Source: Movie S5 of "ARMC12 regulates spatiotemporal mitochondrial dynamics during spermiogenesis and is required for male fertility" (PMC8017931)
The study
The authors ask what ARMC12, an armadillo-repeat protein expressed mainly in the testis, does in forming the mitochondrial sheath, the mitochondria wrapped around the midpiece of the mammalian sperm tail. They use gene-edited mice, and also express the protein in cultured cell lines.

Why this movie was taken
It belongs to the cultured-cell part. COS-7 cells, which are not germ cells, were transiently transfected with FLAG-tagged Armc12 and filmed live by time-lapse microscopy. There is one panel, with a single red channel on a dark background, labelled "Armc12 overexpression". Red is taken to be a mitochondrial label; the text available does not name the dye or reporter. A white arrow, present in the first frame and absent in the last, was added by the authors to point out one cell. Transfection is transient, so not every cell need express the protein, and ARMC12 itself is not shown in a separate colour. No clock or scale bar is visible in the first and last frames, and frame interval and duration are not known.

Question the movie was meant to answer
Does the form or distribution of mitochondria in these cells change over time, and if so how and in which cells?

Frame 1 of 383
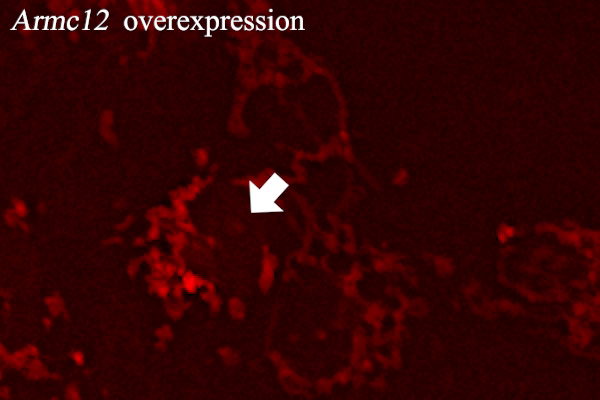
COS-7 cells normally keep their mitochondria as a changing network: tubules fuse through mitofusins and OPA1, divide through DRP1, and travel along microtubules, so the organelles stay spread around the nucleus and out into the cytoplasm. Developing sperm do something different, lining up separate mitochondria and packing them end to end around the tail. In testis, ARMC12 binds the outer-membrane channels VDAC2 and VDAC3 (PMC8885739), so it could plausibly link one mitochondrion to another. By putting it into cells that have no tail, the experiment asks whether it can by itself change how mitochondria associate.

At the start, the cells already differ. In the arrowed cell, short, thick mitochondria are crowded into a dense cluster along one side of the probable nucleus, with a few separate rods and granules outside it. The upper and adjacent neighbours instead hold thin, branching tubules that loop around their nuclei, closer to the usual COS-7 pattern, but a partly visible cell on the arrowed cell's other side also has coarse clumps, so one cell is not unique. The clustering could reflect ARMC12 drawing mitochondria together, but stress, cell retraction or dynein-driven gathering near the nucleus could look similar. The arrow marks a cell the authors describe as aggregated; since ARMC12 is not visible, it does not show which cells express it.

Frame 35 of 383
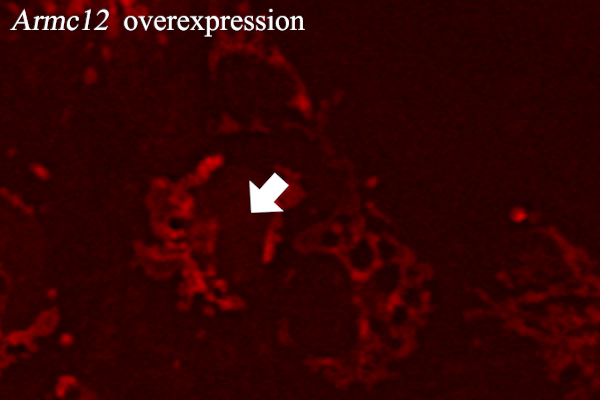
The arrowed cell keeps its mitochondria gathered on one side of the probable nucleus, but the cluster is being remodelled rather than steadily tightened. Its short, thick elements shift into loops and folded chains around small gaps, and by now the mass looks slightly more open, with arms curving along the nuclear edge. A separate group on the opposite side persists, changing between a rod and a beaded or branched form, so not all mitochondria have been drawn in. Several granules below the cluster are no longer visible; they may have joined it or left the focal plane.

This fits mitochondria that stay associated while still able to move, as adhesion promoted by ARMC12 might allow, though fusion or motor-driven gathering could do the same. Contact and fusion cannot be told apart at this resolution. The neighbours also rearrange, one into a mesh beside its nucleus and another into splayed filaments, but remain largely tubular. Movement alone therefore does not distinguish the arrowed cell; coarse, persistent clustering does.

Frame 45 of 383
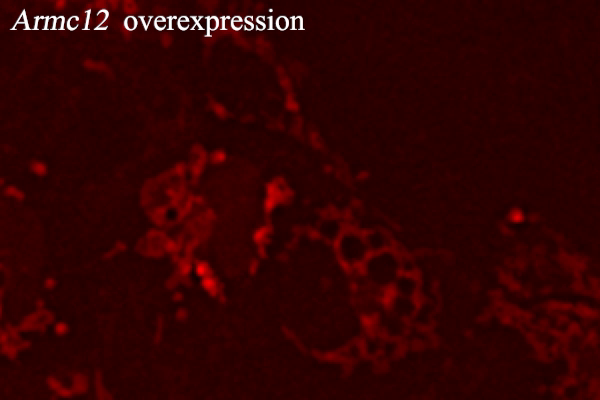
The arrowed cell's mitochondria stay clustered but change shape: elongated elements give way to rounder, swollen-looking ones. The thick rod at the top of the cluster is replaced by a thin strand beside a separate granule, then by a small loop, while the main mass becomes broad lobes with dimmer interiors and its lower arm shortens into bright lumps. With the arrow gone, the group across the nucleus proves to be a rounded body linked to a rod; it condenses into two lumps joined by a narrow bridge, with a fragment below.

DRP1-driven division, swelling or curling into rings could produce these shapes, as could mitochondria sticking together; tilting through focus may contribute. Small granules are again visible below the cluster, so the earlier ones need not have joined it. The upper neighbour's arc also becomes beaded, so rounding is not unique to the arrowed cell, whereas the adjacent cell keeps its mesh around dark, possibly vacuolar spaces. Clustering has not clearly tightened.

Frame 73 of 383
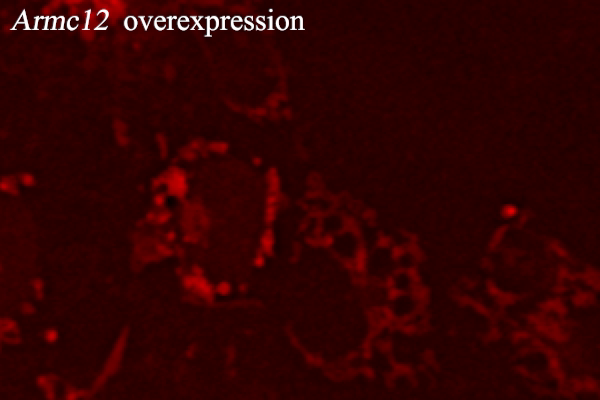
The arrowed cell's mitochondria are now being redistributed along the rim of the probable nucleus, rather than pulled further into one clump. Across the nucleus, the two bridged lumps extend downward, thin and partly separate at the middle, then form a nearly continuous, straight beaded column. The main cluster meanwhile breaks from broad, dim lobes into compact lumps. Short mitochondria line the upper nuclear edge, and rounded ones appear beneath it beside the bright lower mass, leaving a broken ring. "One-sided cluster" therefore no longer describes this cell well.

Beads that stay in a row after thinning suggest contact without complete merging, as ARMC12-promoted adhesion might produce. DRP1 constricting a single tubule, or microtubules guiding mitochondria past the nucleus, could look the same, and focal shifts may reveal some pieces. The adjacent cell keeps its branching mesh despite rearranging, so coarse, beaded perinuclear mitochondria still set the arrowed cell apart, but do not establish the cause.

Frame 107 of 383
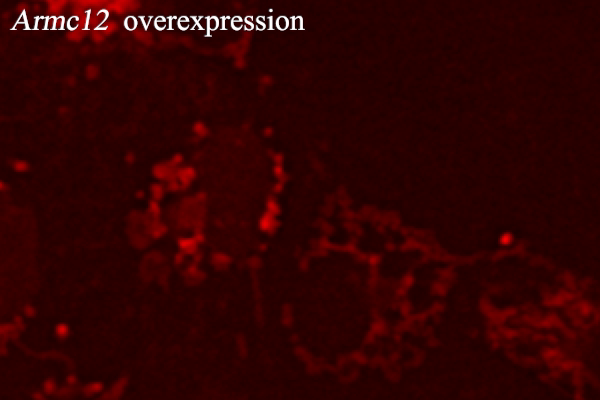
The arrowed cell's mitochondria now separate and regroup repeatedly without returning to a tubular network. Beside the nucleus, the beaded column first becomes a smoother strand curving over the nuclear shoulder, then breaks into an upper arm and a lower lump. The gap later narrows, leaving compact beads and finally an irregular chain. Regrouping in the same place fits mitochondria that adhere without fully merging, as ARMC12 might promote, although cycles of DRP1 division and fusion, a shared microtubule track or focal drift could do the same. Single thin, straight tubules still project from the lower end of the cluster early on and from the lower nuclear edge at the end, so tubule formation is not abolished.

On the opposite side, the cluster fragments into granules around larger, dim, rounded bodies, which may be swollen mitochondria or other compartments that took up label. The probable nucleus carries a faint haze, as it has since early on, so this is not a sudden release of label. The adjacent cell also remodels but keeps branching tubules and ends with a long, thin one reaching toward its neighbour. Above, the tubular upper neighbour moves out of view, while another cell with dense, bright mitochondria comes into view at the edge.

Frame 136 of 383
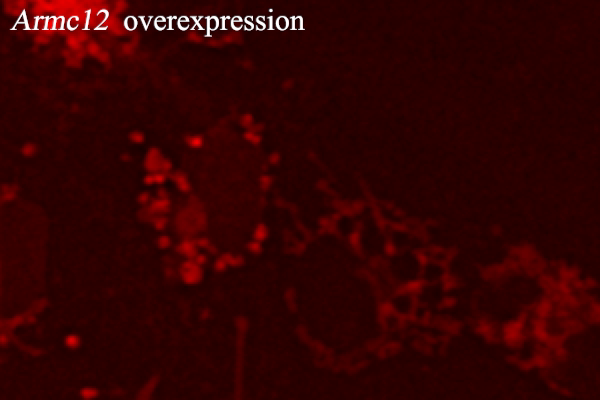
The arrowed cell breaks up the row on one nuclear flank into separate granules, while most of its mitochondria stay gathered on the other side. The beaded column first packs into a straight, nearly continuous row, then splits: its upper part scatters over the nuclear shoulder, while its lower part briefly curves beneath the nucleus before breaking into lumps. On the opposite side, a strand briefly links the cluster to the granule above it, then is lost. ARMC12-promoted adhesion could allow such repeated contact if it is reversible, but fission, transport along microtubules or movement through focus could also account for it. A thin, bead-tipped tubule stays below the nucleus, so fragmentation is incomplete.

The outer dim lobes shrink from view, but one dim, rounded body stays beside the nucleus while its surroundings reshuffle. The adjacent cell has a similar hazy patch in the hollow between its nucleus and its mesh, so this is probably an ordinary compartment, perhaps the Golgi and centrosome region, rather than a swollen mitochondrion. A similar nuclear haze in the cell to the left weakens the idea that it marks stress in the arrowed cell. The adjacent cell still maintains a branching mesh, with straight tubules extending outward.

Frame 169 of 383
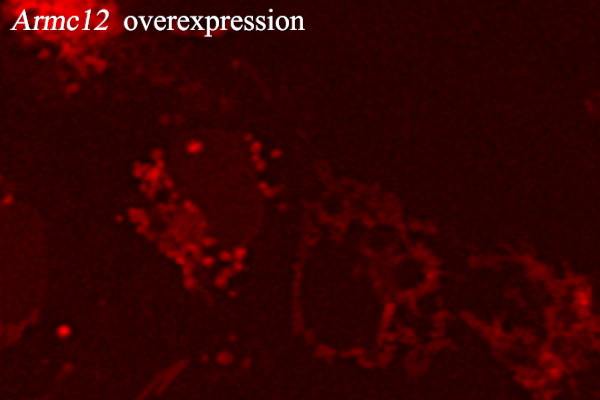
The arrowed cell's mitochondria are now smaller, more separate granules, and they are gathering again on one side of the probable nucleus. Its lobed cluster breaks into many small bodies around the persistent dim compartment. Along the opposite edge, the last large lump ends up among granules at the lower pole, leaving that flank nearly bare, with only a scattered group at the shoulder. The earlier spread around the nucleus was therefore not sustained. The granules stay crowded but distinct, as adhesion without fusion would predict, though DRP1 division with little refusion, or dynein-driven gathering, fits equally well.

The far neighbour instead extends a continuous mitochondrial arm that seems to meet the adjacent cell's mesh, then loses the link. This is probably overlap of two cell edges rather than fusion between cells. Below the arrowed cell, a long tubule bends and is then replaced by granules, through fission or loss of focus, so fragmentation may not be unique to the arrowed cell.

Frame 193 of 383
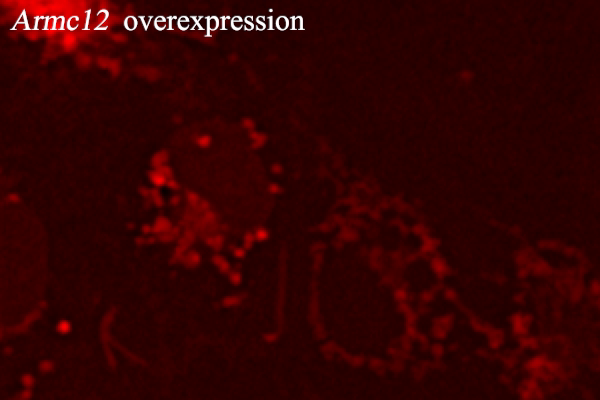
The arrowed cell's mitochondria are now lining up into short chains without merging. Loose granules at the lower pole of its nucleus first form a row of about three beads against the nuclear edge. A second chain then extends outward from the cluster, and the row tilts into a slanting string whose beads remain distinct. An outlying granule, probably one body tracked throughout, moves toward the cluster but stops short. Such end-to-end contact fits ARMC12-promoted adhesion and loosely recalls sheath assembly, but a shared microtubule or incomplete DRP1 division could also align them. The persistent dim body barely changes.

Below this cell, a long, thin mitochondrion with a bead at its tip reappears, curves, then straightens between the two cells, so its earlier replacement by granules was probably loss of focus or reversible fission, not lasting fragmentation. Its parent cell is unclear. The adjacent cell's mesh ends more beaded and again seems to touch its far neighbour, so beading alone is not specific to the arrowed cell.

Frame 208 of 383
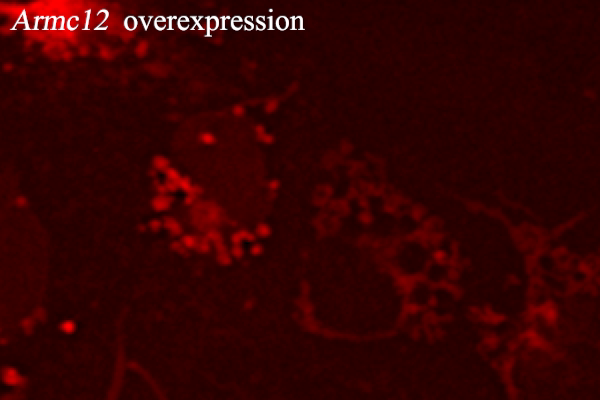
The arrowed cell pulls its spread-out chains back into a compact arc beneath the nucleus, while its mitochondria stay mostly distinct. The slanting string of beads and the outward chain fold into a crowded group, ending partly as a small ring around a gap. Beads that change partners yet remain close fit ARMC12-promoted adhesion, but dynein-driven gathering with little fusion would look similar. The dim body persists beside the nucleus.

The long, thin mitochondrion probably belongs to this cell: a bent strand appears against its nuclear flank, then a hairpin with a beaded end above the nucleus, and finally a strand along the upper nuclear edge. If these are one organelle, it travels past the nucleus and this cell still supports long tubules. Separate tubules entering focus remain possible.

The adjacent cell's beads under its nucleus become a smooth, continuous arc, so its beading was reversible, probably through refusion. It loses apparent contact with its far neighbour, which shows long, branching tubules.

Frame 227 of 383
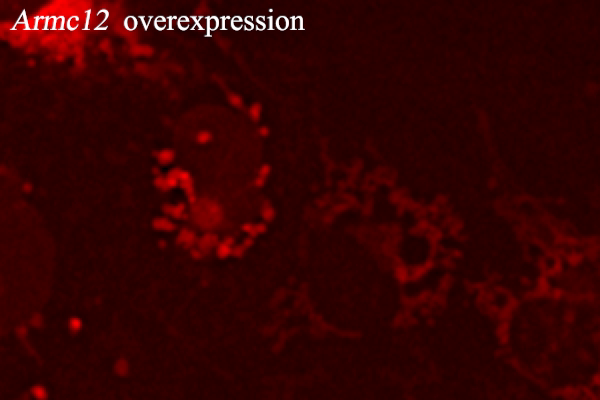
The arrowed cell opens its crowded arc into a beaded crescent that follows the nuclear edge, but most mitochondria remain on the same side, so the gathering loosens only slightly. The small ring opens early and its beads form a row climbing the flank facing the adjacent cell, where separate beads now nearly complete a necklace. Neighbours stay close without becoming a smooth tubule, as ARMC12-promoted adhesion would allow, but confinement against the nucleus or a shared microtubule could also align them. Within the cluster, a few bodies end as a short, hooked rod beside the dim compartment, through contact or fusion. A smooth strand caps the nucleus midway, then gives way to beads, one trailing a thin tail outward, so some tubular mitochondria probably persist.

The adjacent cell's smooth arc shortens and ends as a branched patch with a short tail, so that continuity was not stable either. Its mesh still wraps a dark, probably vacuolar space, and the far neighbour reshapes its branches into a web bordering its nucleus. Both stay dynamic yet more networked than the arrowed cell.

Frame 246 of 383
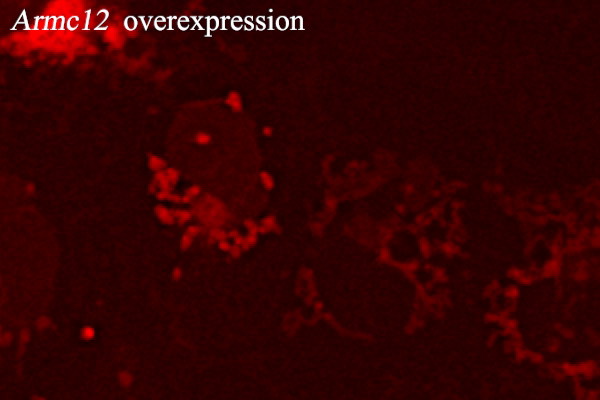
The arrowed cell's mitochondria keep changing partners within the cluster, while one keeps a swollen head and thin tubular tail. Above the nucleus, two beads come together, and the tail that had pointed outward is replaced by a long, fine strand hugging the nuclear edge, probably the same organelle. It stays attached as it lies closer to the nucleus and fades, perhaps drawn thin along a microtubule. Some of these mitochondria can therefore form tubules, which argues against complete fragmentation.

The hooked rod near the dim compartment briefly links to lower bodies in a chain, then breaks into beads that regroup around small gaps. Such turnover favours contact or incomplete division over stable fusion, but only four new exposures cover it and their spacing is unknown, so it cannot be called fast. Beads beneath the nucleus pack into a short, branched row as the facing flank thins out, so the near-necklace did not last. ARMC12-promoted adhesion remains possible, but it would have to be reversible.

The adjacent cell briefly reforms a smooth arc beside its nucleus, which then beads while keeping its tail, and the far neighbour's web coarsens; both remain networked.

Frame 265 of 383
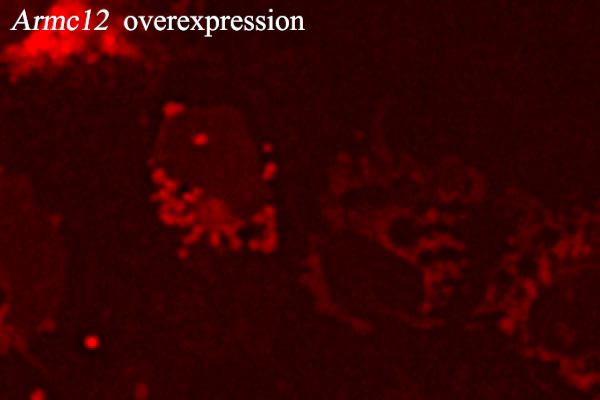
The arrowed cell moves its swollen-headed mitochondrion around the nucleus with the thin tail leading. The tail fades from the upper nuclear edge while a faint branched strand lies just outside. It then reappears, thickens and bends outward, and as the head slides across, it ends against the flank with its tip near the cluster. Pulling by a motor on a microtubule would explain this, and the tail's recovery suggests its earlier fading was partly a focal effect. Head and tip approach the cluster without visibly joining it.

The cluster first packs into a nearly continuous band around the dim body, then opens into short rods, while beads at its far end close around a gap. Two beads on the facing flank draw together but stay distinct. Reversible ARMC12-promoted adhesion fits, as does transport with little fusion.

The adjacent cell draws its branched patch into a long, smooth arc along its nucleus, which later thickens, so it still rebuilds tubules, probably by fusion. The bright cell above packs its mitochondria into a denser, brighter mass. It may be aggregating more strongly than the arrowed cell, or retracting and rounding up as a stressed cell would.

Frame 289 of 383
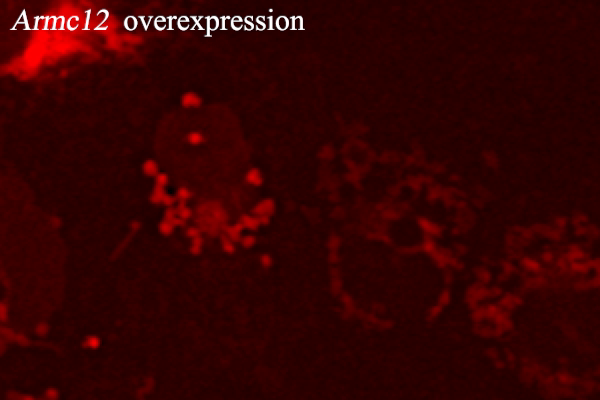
The arrowed cell lets some mitochondria join while others separate, so its crowding remains an exchange of partners. On the flank facing the adjacent cell, the two beads that had stayed distinct touch, form an elongated body and end as one compact lump. Its persistence makes fusion or firm adhesion more likely than a passing encounter, but resolution cannot separate them. Beneath the nucleus, beads that had closed around a gap open into a short chain, and one ends apart from the cluster. Reversible ARMC12-promoted adhesion fits both outcomes, as do fusion, DRP1 division and transport. The dim body persists.

The head above the nucleus loses its visible tail just as a thin, bead-tipped rod appears outside the cluster and then slowly tilts. The tail may have been pinched off by fission and drifted away as this rod, or it may have left focus while a different mitochondrion entered.

The adjacent cell briefly builds smooth strands around its probable vacuole, then they break up and its nuclear arc beads, but its mesh remains.

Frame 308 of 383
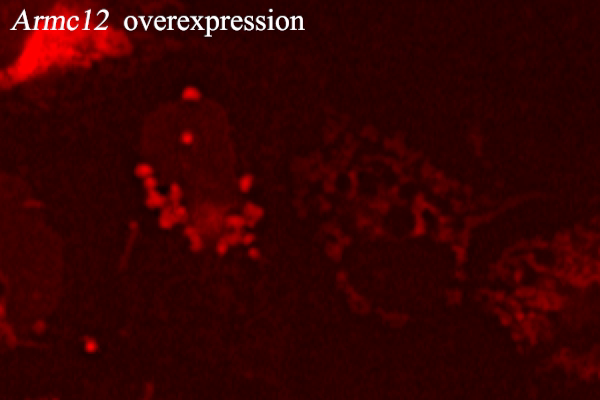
The arrowed cell keeps nearly all its mitochondria as compact beads crowded around the dim body, so its organisation holds while individual contacts shift. On one side the beads join into a thicker, knobbly chain. On the other they tighten into a small group, and the bead that had ended apart moves back to its edge. The lump formed on the flank stays a single body, now slightly elongated, which favours fusion or firm adhesion over a passing touch. Reversible ARMC12-promoted adhesion remains plausible, but limited space beside the nucleus could also keep beads together. The bead-tipped rod outside the cluster tilts further without fragmenting.

The adjacent cell shows the contrast: a faint, separate strand beyond its mesh is later seen as a long, thin tubule continuous with a branch, probably by extension along a microtubule and fusion, or by coming into focus. Its nuclear arc smooths, then breaks up again. The far neighbour's mesh briefly surrounds a dark round space, then becomes a dense tangle, so vacuole-like spaces are not unique to one cell.

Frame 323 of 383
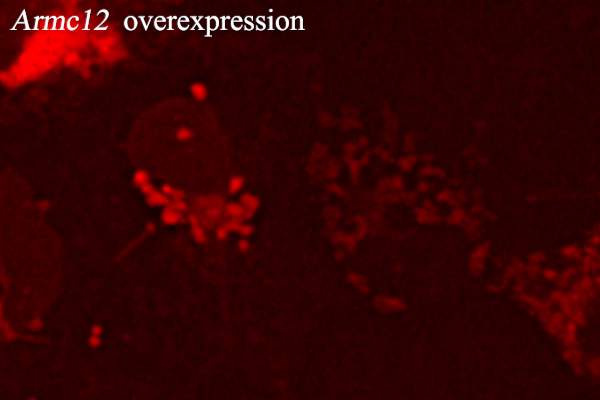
The adjacent cell's network now breaks into short pieces, so the contrast with the arrowed cell weakens. Its long tubule loses its visible link to the mesh early, leaving a faint distant strand, and a thick segment ends up isolated beside the nucleus. Beneath the nucleus, beads first rejoin into a smooth arc, then quickly separate into two short bodies. DRP1 division outpacing refusion would explain this, perhaps from light stress during imaging, though tubules leaving focus could exaggerate it. The far neighbour also looks more granular.

The arrowed cell instead packs its beads closer under the nucleus, forming an almost continuous band around the dim body. The flank lump stays single, which again favours fusion or firm adhesion. The bead-tipped rod swings so that its bead points at the cluster without joining. Dense clustering, rather than fragmentation, is therefore what still distinguishes this cell; ARMC12-promoted adhesion fits, as does gathering by dynein.

Away from these cells, a lone granule becomes a touching pair, by division or by a second one coming into view.

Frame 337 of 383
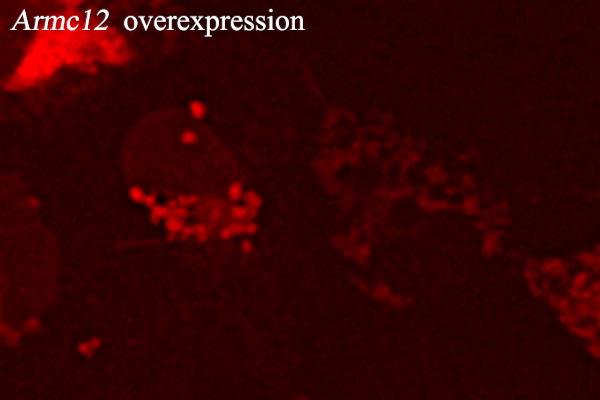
The adjacent cell reconnects only locally, so most of its network stays in short pieces. A small loop forms in its mesh, a strand now follows the upper edge of its nucleus, a fine tubule projects outward, and the two bodies beneath the nucleus end as one tapered strand. Refusion would explain these joins, though tubules returning to focus may contribute. Its largest connected piece nevertheless remains about half the share it held before the breakup, and its label is dimmer, so division may still outpace refusion, or thin links may have become too faint to see.

The arrowed cell's beads flatten into a band under the nucleus, strung around small gaps and still distinct, and this gathering is now tighter than at any earlier stage. The bead-tipped rod reaches the cluster, its bead becoming indistinguishable from the lower edge. The rod then dims and swings beneath, so this was probably docking without clear fusion. Two beads at the upper nucleus draw closer without touching. Capture with little merging fits ARMC12-promoted adhesion, as does microtubule transport.

The far neighbour draws its edge away from the adjacent cell but remains networked.

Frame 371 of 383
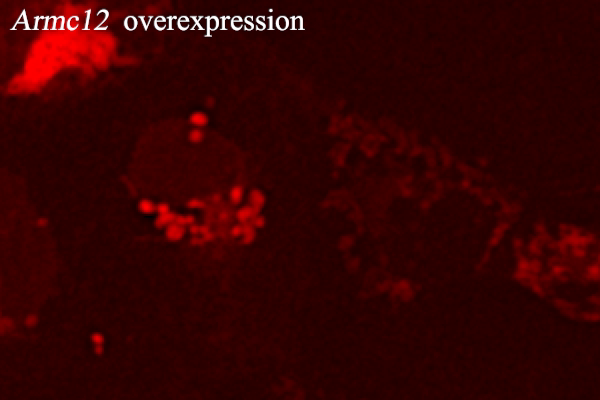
The adjacent cell keeps remodelling as a patchy, fading network while the arrowed cell's mitochondria stay beaded. On the adjacent cell's flank facing the far neighbour, a short, blunt segment becomes a long, tapered strand along the nuclear edge. It persists, briefly looks frayed into short pieces, then appears continuous again. Extension along a microtubule with fission and refusion would explain this, though focus may contribute. The strand beneath its nucleus instead shortens into a lumpy patch, and the mesh as a whole regains no large connected piece.

The far neighbour moves its edge back toward this cell, so its earlier withdrawal was temporary. Its mesh stays branched, opening around a dark space midway.

In the arrowed cell, the two upper beads close their gap until they nearly touch, yet remain distinct. The band beneath the nucleus resolves into rounder beads around the dim body without loosening, and a faint rod ends beside its far bead along the nuclear edge, while the rod below nearly disappears. Close association with little visible merging still fits reversible ARMC12-promoted adhesion, but reduced fusion with dynein-driven gathering remains equally possible.

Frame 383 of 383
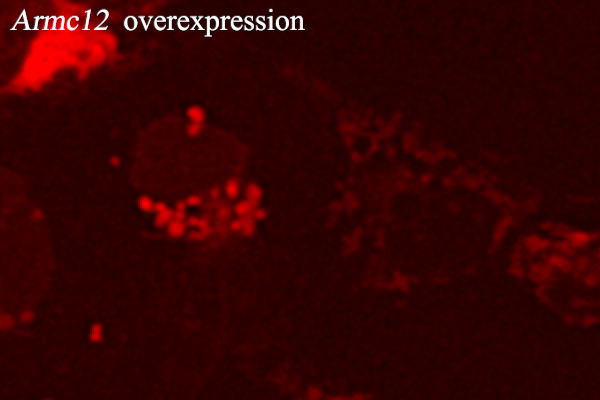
The arrowed cell ends with its mitochondria still exchanging contacts at the nuclear edge. The two upper beads tilt, then touch and stay joined as a waisted, two-lobed body. The remaining waist suggests adhesion or incomplete fusion, which resolution cannot separate. At the far end of the band, a faint rod along the nucleus gives way to a bead, then to a granule lying clear of it. One mitochondrion may have rounded up and been carried outward, or a different one came into focus. The band itself only opens a gap, its beads still crowded around the dim body.

The lone pair outside also closes up, so pairing is not unique to this cell. The adjacent cell shortens its flank strand and ends as a faint, patchy mesh with few long connections.

Overall, individual contacts turn over while the gathering as a whole tightens: after spreading around the nucleus, the mitochondria have drawn in to one pole, and their mean distance from the cluster's centre is about a quarter less than at its widest. This fits reversible ARMC12-promoted adhesion, or dynein-driven gathering with little fusion, without proving either.

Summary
COS-7 mitochondria fuse, divide and travel along microtubules. ARMC12 is being tested for whether it makes them associate. The film holds 80 separate exposures, each shown for four or five frames, at an unknown interval, so times are frame numbers and single organelles cannot always be followed.

The arrowed cell starts with short, thick mitochondria clustered beside its nucleus (frame 1). They become rounded bodies and beaded rows around much of the nucleus (73 to 107), gather on one side by 169, and line up in chains by 193. They then draw into a crescent (227) and finally a compact band at one nuclear pole around a dim body (308 to 383). Individual contacts keep changing, although two beads merge into one lasting lump by 289 and another pair ends joined at 383. A few thin tubules persist outside the cluster.

The adjacent cell keeps a branching mesh until its network breaks up by 323; it then reconnects only locally and ends faint and patchy. The two cells' nuclei end about twice as far apart as they began. A bright cell above packs its mitochondria into a dense mass.

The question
Yes for form and distribution; the cause is not shown. In the arrowed cell, short, thick elements (1) become discrete beads (107, 227). Their distribution goes from one-sided to a partial ring, and then, from about 112 on, gathers progressively at one pole: mean distance from the cluster's centre falls by about a quarter, with only small reversals. Clustering was present at the start, so its onset was not filmed. The bright cell above also condenses (from about 200 on). The adjacent and far cells stay more spread out, although the adjacent cell fragments late.

This fits ARMC12-promoted adhesion: ARMC12 binds VDAC2 and VDAC3 in testis (PMC8885739), and a mitofusin variant that tethers without fusing also causes perinuclear clusters (PMC9568670). Dynein gathers mitochondria near the microtubule-organising centre in virus-infected cells (PMC6598784), so tethering is not the only route. ARMC12 is not visible, and the other movies show sperm, so there is no COS-7 control.

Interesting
The nuclei of the arrowed cell and the cell to its left carry a faint haze from early on, and in the arrowed cell it grows by roughly half or more, while the adjacent nucleus stays darker. Both hazy cells have coarse or sparse mitochondria, though the left cell keeps a few rods. Label might escape from depolarised mitochondria, or differ in expression or uptake. Confidence is moderate for the pattern, low for the cause. Test with a potential-sensitive dye, a fixed matrix marker and ARMC12 staining in the same cells.

Beads gather around a dim, rounded body beside the nucleus, and the adjacent cell has a similar hazy patch in the same place (107, 227, 308). It is probably a normal Golgi or centrosome region, which would make motor-driven gathering there plausible. Confidence in its persistence is high, in its identity low. Test with Golgi and centrosome markers, and by depolymerising microtubules.

The bright cell above condenses into a compact mass (193 to 383). This may be strong mitochondrial aggregation, or retraction and dying. Confidence is high that it brightens and compacts, low on why. Test with tagged ARMC12, a membrane marker and a death reporter.

Light may add to the beading and late fragmentation: excitation of red mitochondrial dyes can reversibly bead mitochondria in fibroblasts (PMC11853634). Confidence is low. Test with fewer exposures and untransfected cells.

